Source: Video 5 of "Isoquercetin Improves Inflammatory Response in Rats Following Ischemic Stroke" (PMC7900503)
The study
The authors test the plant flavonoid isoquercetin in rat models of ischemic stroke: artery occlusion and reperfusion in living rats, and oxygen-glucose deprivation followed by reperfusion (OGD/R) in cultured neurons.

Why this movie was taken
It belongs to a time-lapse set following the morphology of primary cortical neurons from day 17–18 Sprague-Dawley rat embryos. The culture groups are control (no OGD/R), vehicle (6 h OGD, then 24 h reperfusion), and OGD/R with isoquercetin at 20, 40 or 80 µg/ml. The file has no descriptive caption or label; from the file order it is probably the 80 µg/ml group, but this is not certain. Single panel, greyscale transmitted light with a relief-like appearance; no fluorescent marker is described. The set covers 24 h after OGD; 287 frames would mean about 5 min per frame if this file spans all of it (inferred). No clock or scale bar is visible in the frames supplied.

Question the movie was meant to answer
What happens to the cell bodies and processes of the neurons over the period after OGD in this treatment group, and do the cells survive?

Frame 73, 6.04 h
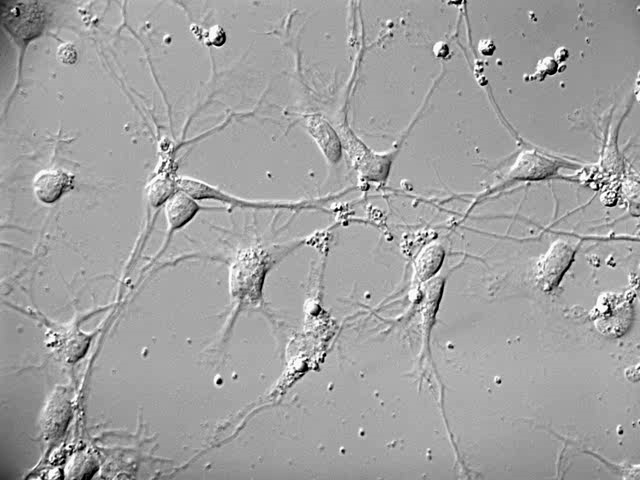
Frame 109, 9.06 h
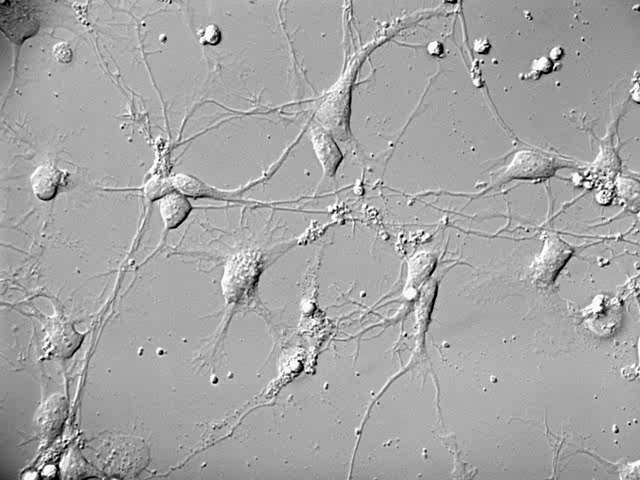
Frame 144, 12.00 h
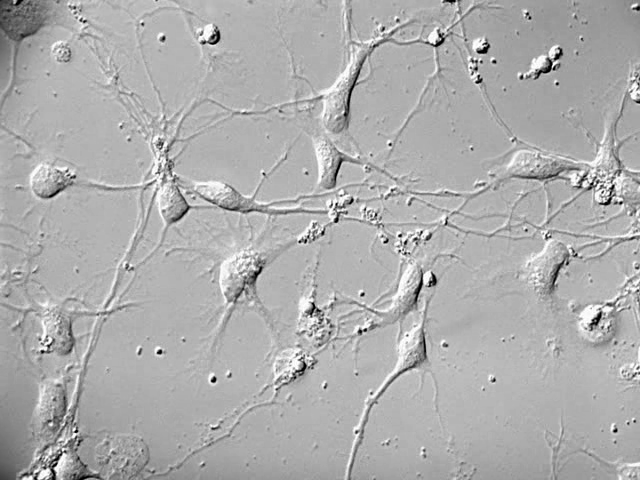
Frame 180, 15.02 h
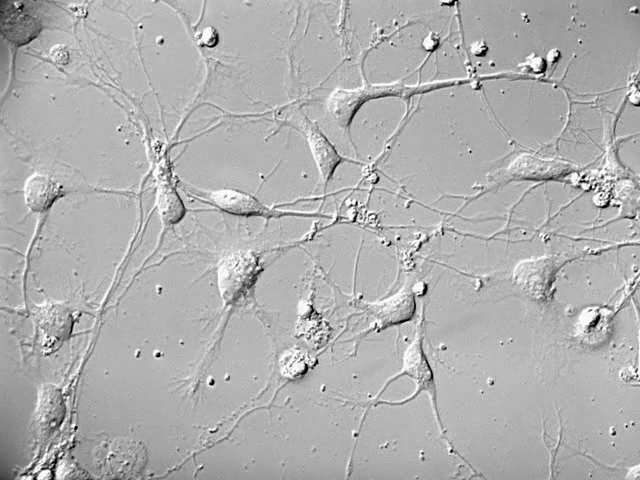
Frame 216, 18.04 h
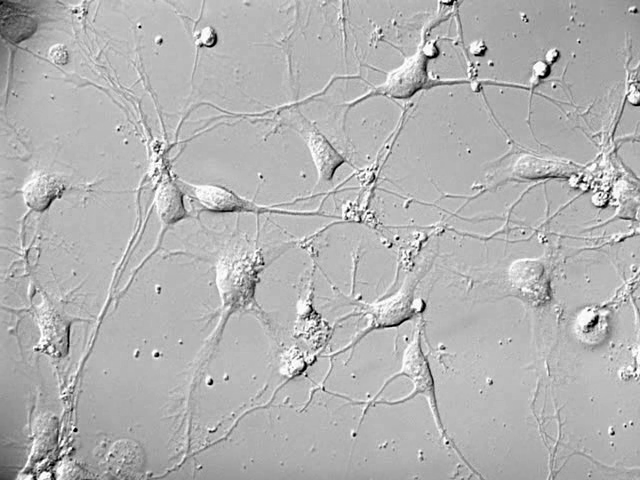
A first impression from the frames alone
A migrating neuron seems to send a new arm back along the strand it left behind. Frames: as the soma moves up its leading process (about 7.5-8.6 h), a thin oblique strand stays where its old right-hand process ran, past a fixed dark particle that marked the process base at 0 h. At about 12.3-13.7 h a thick branched arm from the relocated cell comes down this line, past the same particle, to the vesicle cluster at the old site. Inference: the abandoned strand (axon remnant, retraction fibre or adhesive trail) may act as a path memory that guides later growth. The lower stacked neuron also regrew along a persisting strand (notes), so this may be a general rule of rerouting here. The strand could instead belong to another cell.

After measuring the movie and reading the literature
Nerve cell arm grows along an existing fibre
In one event, a moving rat brain neuron sent a new arm back towards its old position along a thin fibre, but the fibre was already there hours before the cell left, so this looks more like ordinary growth along an existing neurite than a memory of the cell's own path.

Two things cannot be tested here: who owns the strand, and whether it steers the arm. What follows rests on one event in one cell.

The event is real. A neuron in the upper centre moves its cell body up and left between about frames 90 and 104. A thin oblique fibre stays visible beside its old place. At frame 144 a growth cone from the relocated cell is at the upper end of this fibre; it runs down past a fixed dark particle and reaches the old site by frame 150. The front covers about 85 pixels in four frames, roughly 1.5 µm/min if the figure's scale bar applies. The arm lies within about 3 pixels of the earlier fibre, and none of 129 rotated copies of its path meets as strong an earlier ridge. There are no repeated frames; drift is slow and corrected.

The "left behind" part is where the reading weakens. The fibre is a separate strand from about frame 26-34, and its contrast is the same before and after the soma leaves (31-44 and 33-43; bare ground about 5). Once uncovered, it continues past the old cell edge into the neurite bundle below. At frames 12-22 and 36-44 other excursions ran up the same line and withdrew. This looks like a shared track, most simply another cell's neurite. But a thicker process lay on the line at frame 1, and a thin link joined soma and strand during departure, so a remnant of the cell's own process is not excluded.

There is no general rule. Of four hand-traced arms only this one passed the rotation test. The same cell's next arm crossed a bare gap, and a neighbour's arm crossed the strand instead of following it. The lower neuron's "regrowth" is thickening of a process still attached to its soma. In Video_4 a growth cone runs along a thin strand from a soma that never moved, so migration is not needed. An automated survey leaned towards growth on faint ridges in all movies, but most segments had none and it cannot exclude self-thickening.

The best explanation for this event is contact guidance along an existing neurite, about 70% likely. Growth along other axons is stated as background in PMC5478281 and PMC7404203. Footprint memory is known for other motile cells in PMC8257581. The source paper uses the movie only for survival. The finding is a clear example of ordinary growth cone behaviour, of low novelty.

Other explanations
1. Self-left strand acting as path memory (first reader's reading): about 10%. For: the thicker process at f1 and the thin link to the retreating soma. Against: the strand is unchanged by departure and runs on past the soma; the same cell's next arm crosses a bare gap at f163-168 without a strand (earlier ridge 10.5, null 13.0). So no general rule.

2. Refilling of a still-connected thin branch (actin-wave-like thickening): about 12%. For: about 1.5 µm/min is near published waves of 2-3 µm/min; the lower neuron's thin right-hand process thickens again by f160-215. Against: filopodia splay off the strand, and thin fibres stay beside the arm after it swings away.

3. Chance path: about 6%. 0 of 129 rotated paths match, but n = 1, hand-traced, and 1 of 4 paths tested.

4. Adhesive footprint on the substrate without a fibre: about 2%. The strand has neurite-like relief, 6-9 times background contrast.

5. Drift, focus or splice: not supported.

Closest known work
Nearest: PMC5478281 (passages read), eLife 2017. It states as background that growth cones may grow along other axons, and shows axon shafts zippering under tension. Same: growth along an existing neurite. Differs: olfactory explants, no soma migration. What is left as new is only the setting: one migrating cortical neuron whose arm returns to its old site.

PMC7404203 (passages read): review of pioneer and follower axons and adhesion-based fasciculation. Same principle; tract development.

PMC5741660 (passages read): actin waves at 2-3 µm/min with a growth-cone-like shape. Similar speed and look; runs within one neurite.

PMC8257581 (passages read): motile cells leave long-lived footprints that guide their later path. Nearest to the path-memory claim; a substrate footprint on micropatterns, not a fibre or a neuron arm.

PMC4699001 (opening of abstract only): DIC time-lapse of axon zippering.

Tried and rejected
Rotation test on 4 hand-traced arms, observed ridge against null median and fraction of rotations as strong: this arm 31.2 against 9.3 (0.000); f121-125 horizontal arm 16.6 against 34.3 (0.688), although it runs along a faint line visible from f1; f163-168 arm 10.5 against 13.0 (0.561); spindle cell's arm 10.8 against 32.9 (0.913). One of 4 passes.

Whole-movie count of new thick segments against randomly shifted paths: on-path faint ridge in 50% against 3% in the main movie with a short look-back. With a 4 h look-back and wider exclusion it fell to 3 of 15 against 1.2 expected; the other movies gave 23/47 against 12.6, 2/5 against 0.4, 10/39 against 4.4 and 11/30 against 3.7. Most segments in every movie had no clear earlier ridge. The survey cannot tell growth along a strand from slow thickening of the same neurite, so it is weak support.

Survey hits looked at in Video_3 and Video_2 were tangles near dying cells, not clear cases.

The lower neuron's regrowth is thickening of a process still attached to its soma, not a left-behind strand.

